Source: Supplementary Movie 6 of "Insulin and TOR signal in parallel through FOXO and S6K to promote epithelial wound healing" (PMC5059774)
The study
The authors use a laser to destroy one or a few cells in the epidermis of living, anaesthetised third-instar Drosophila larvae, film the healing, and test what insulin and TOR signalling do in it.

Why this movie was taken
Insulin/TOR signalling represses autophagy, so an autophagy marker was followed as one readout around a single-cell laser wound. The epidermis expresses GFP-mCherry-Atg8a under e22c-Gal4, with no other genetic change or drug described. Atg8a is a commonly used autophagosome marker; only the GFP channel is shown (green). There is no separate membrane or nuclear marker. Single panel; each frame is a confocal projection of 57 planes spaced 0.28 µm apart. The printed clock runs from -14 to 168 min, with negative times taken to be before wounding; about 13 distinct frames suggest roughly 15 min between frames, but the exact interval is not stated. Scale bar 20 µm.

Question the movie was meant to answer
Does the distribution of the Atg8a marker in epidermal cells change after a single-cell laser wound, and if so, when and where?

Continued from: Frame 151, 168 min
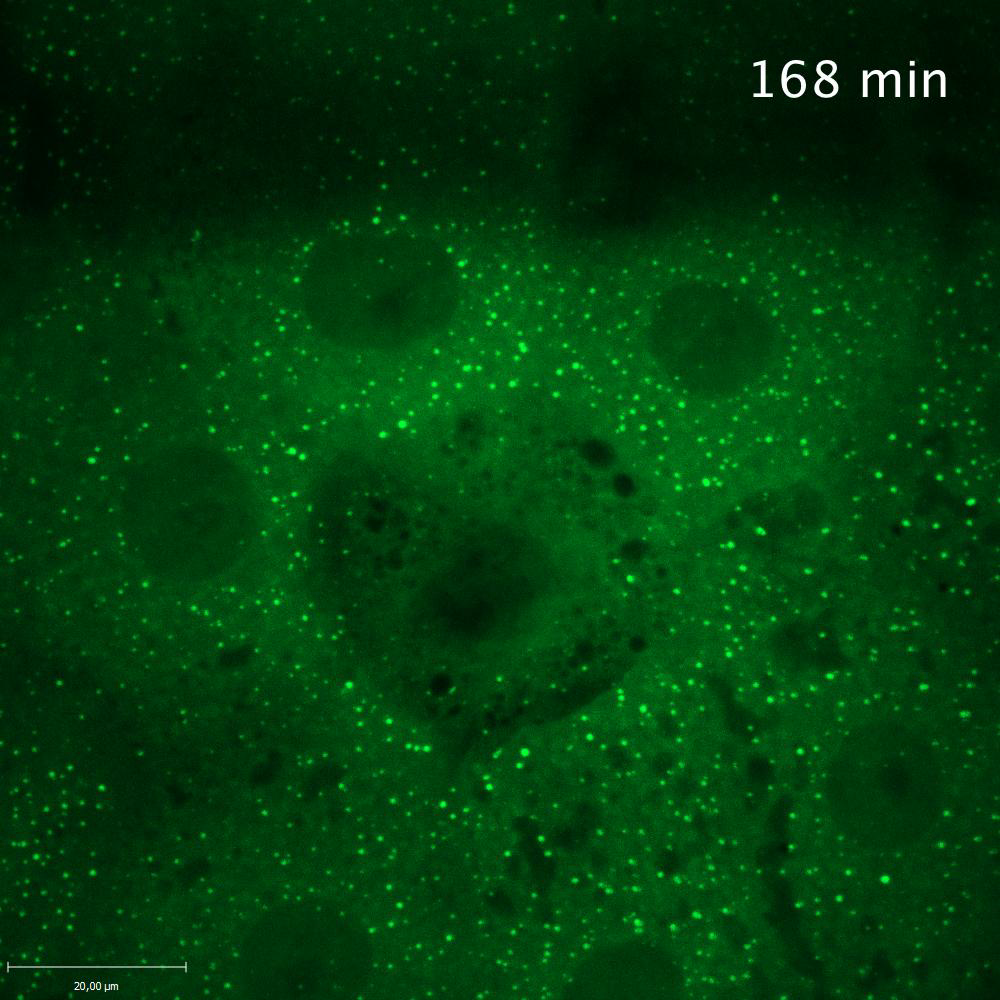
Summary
The larval epidermis closes a wound without dividing, and Atg8a becomes punctate when autophagosomes form. Before wounding, Atg8a was mostly diffuse with scattered puncta, consistent with low, TOR-restrained autophagy. The struck cell lost its soluble marker between 0 and 14 min, probably through ruptured membranes. By 28 min its neighbours had pushed thin sheets into the space, and by 42 min the outer outline had lost about a quarter of its area as cell bodies drew inward, probably under actomyosin tension. The gap shrank to about 9 µm at 98 min and appeared sealed by 126 min, although a small opening could not be excluded. Atg8a responded later: bright puncta first thinned out to a minimum at 42 min, hinted at a rise at 70, increased modestly by 84, were abundant by 98 (about twentyfold over the minimum) and brightened through 168 min. Neighbours therefore began closing before visible autophagosome accumulation, which continued after apparent closure. Eased TOR restraint is a plausible cause, but TOR activity was not shown.

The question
Yes: Atg8a moves from mostly diffuse to strongly punctate. Puncta are sparse from 14 to 56 min, rise faintly at 70, are clear by 98 and strongest at 168. They occur throughout the cytoplasm of surrounding cells at nearly equal density near and far, but are sparse in the newly covered area, without a tight rim. The movie answers when and where within this field, but only partly whether wounding causes the change: one animal is shown without an unwounded, equally imaged control. That matters, because in another movie of the same study FOXO-GFP enters epidermal nuclei within about five minutes of initial imaging, before any wound, so handling alone probably lowers insulin signalling. After wounding, FOXO leaves the nuclei nearest the wound by about 10 min and re-accumulates from roughly 40 to 130 min. A brief insulin pulse that then fades would fit the early dip and later rise of puncta; this is a guess across different animals and markers, and the widespread rise argues for more than a wound-edge signal. GFP puncta alone cannot separate more autophagosome formation from slower clearance, and no insulin or TOR manipulation is shown.

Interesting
First, dim bands between some neighbours are harder to trace beside the wound at 168 min than at 14 min, so cells may overlap or lose lateral membranes and fuse. Autophagy genes are reported to be required for syncytia around laser wounds in this epidermis (PMC13597085). However, a marker-free seam opens by 154 min near one former border, so that pair may still be separate. Confidence is low, because focus and puncta could hide borders. A membrane marker, plus photoactivated GFP in one cell to test cytoplasmic sharing, would decide, with Atg1 or Atg5 knockdown to test a role for autophagy.

Second, two of three measured nuclei darken relative to cytoplasm, from about 0.9 before wounding to 0.8 at 168 min. Atg8a may leave nuclei to supply lipidation; in starved Drosophila, Sir2, which lies in fat-body nuclei, deacetylates Atg8a to activate autophagy (PMC7262597). Confidence is low, since depth and cell shape affect contrast. Ratios in single planes, with a control fluorescent protein, would test this.

Third, a marker-free compartment beside the wound enlarged to about 4.4 µm by 98 min, then shrank by 126, and others filled the sheets. They could store engulfed fluid or corpse material; in the study's Brainbow movie a neighbour beside a dead cell holds similar dark, round compartments. The change is clear, its identity uncertain; extracellular dextran and Rab5, Rab7 or Lamp1 markers would test it.

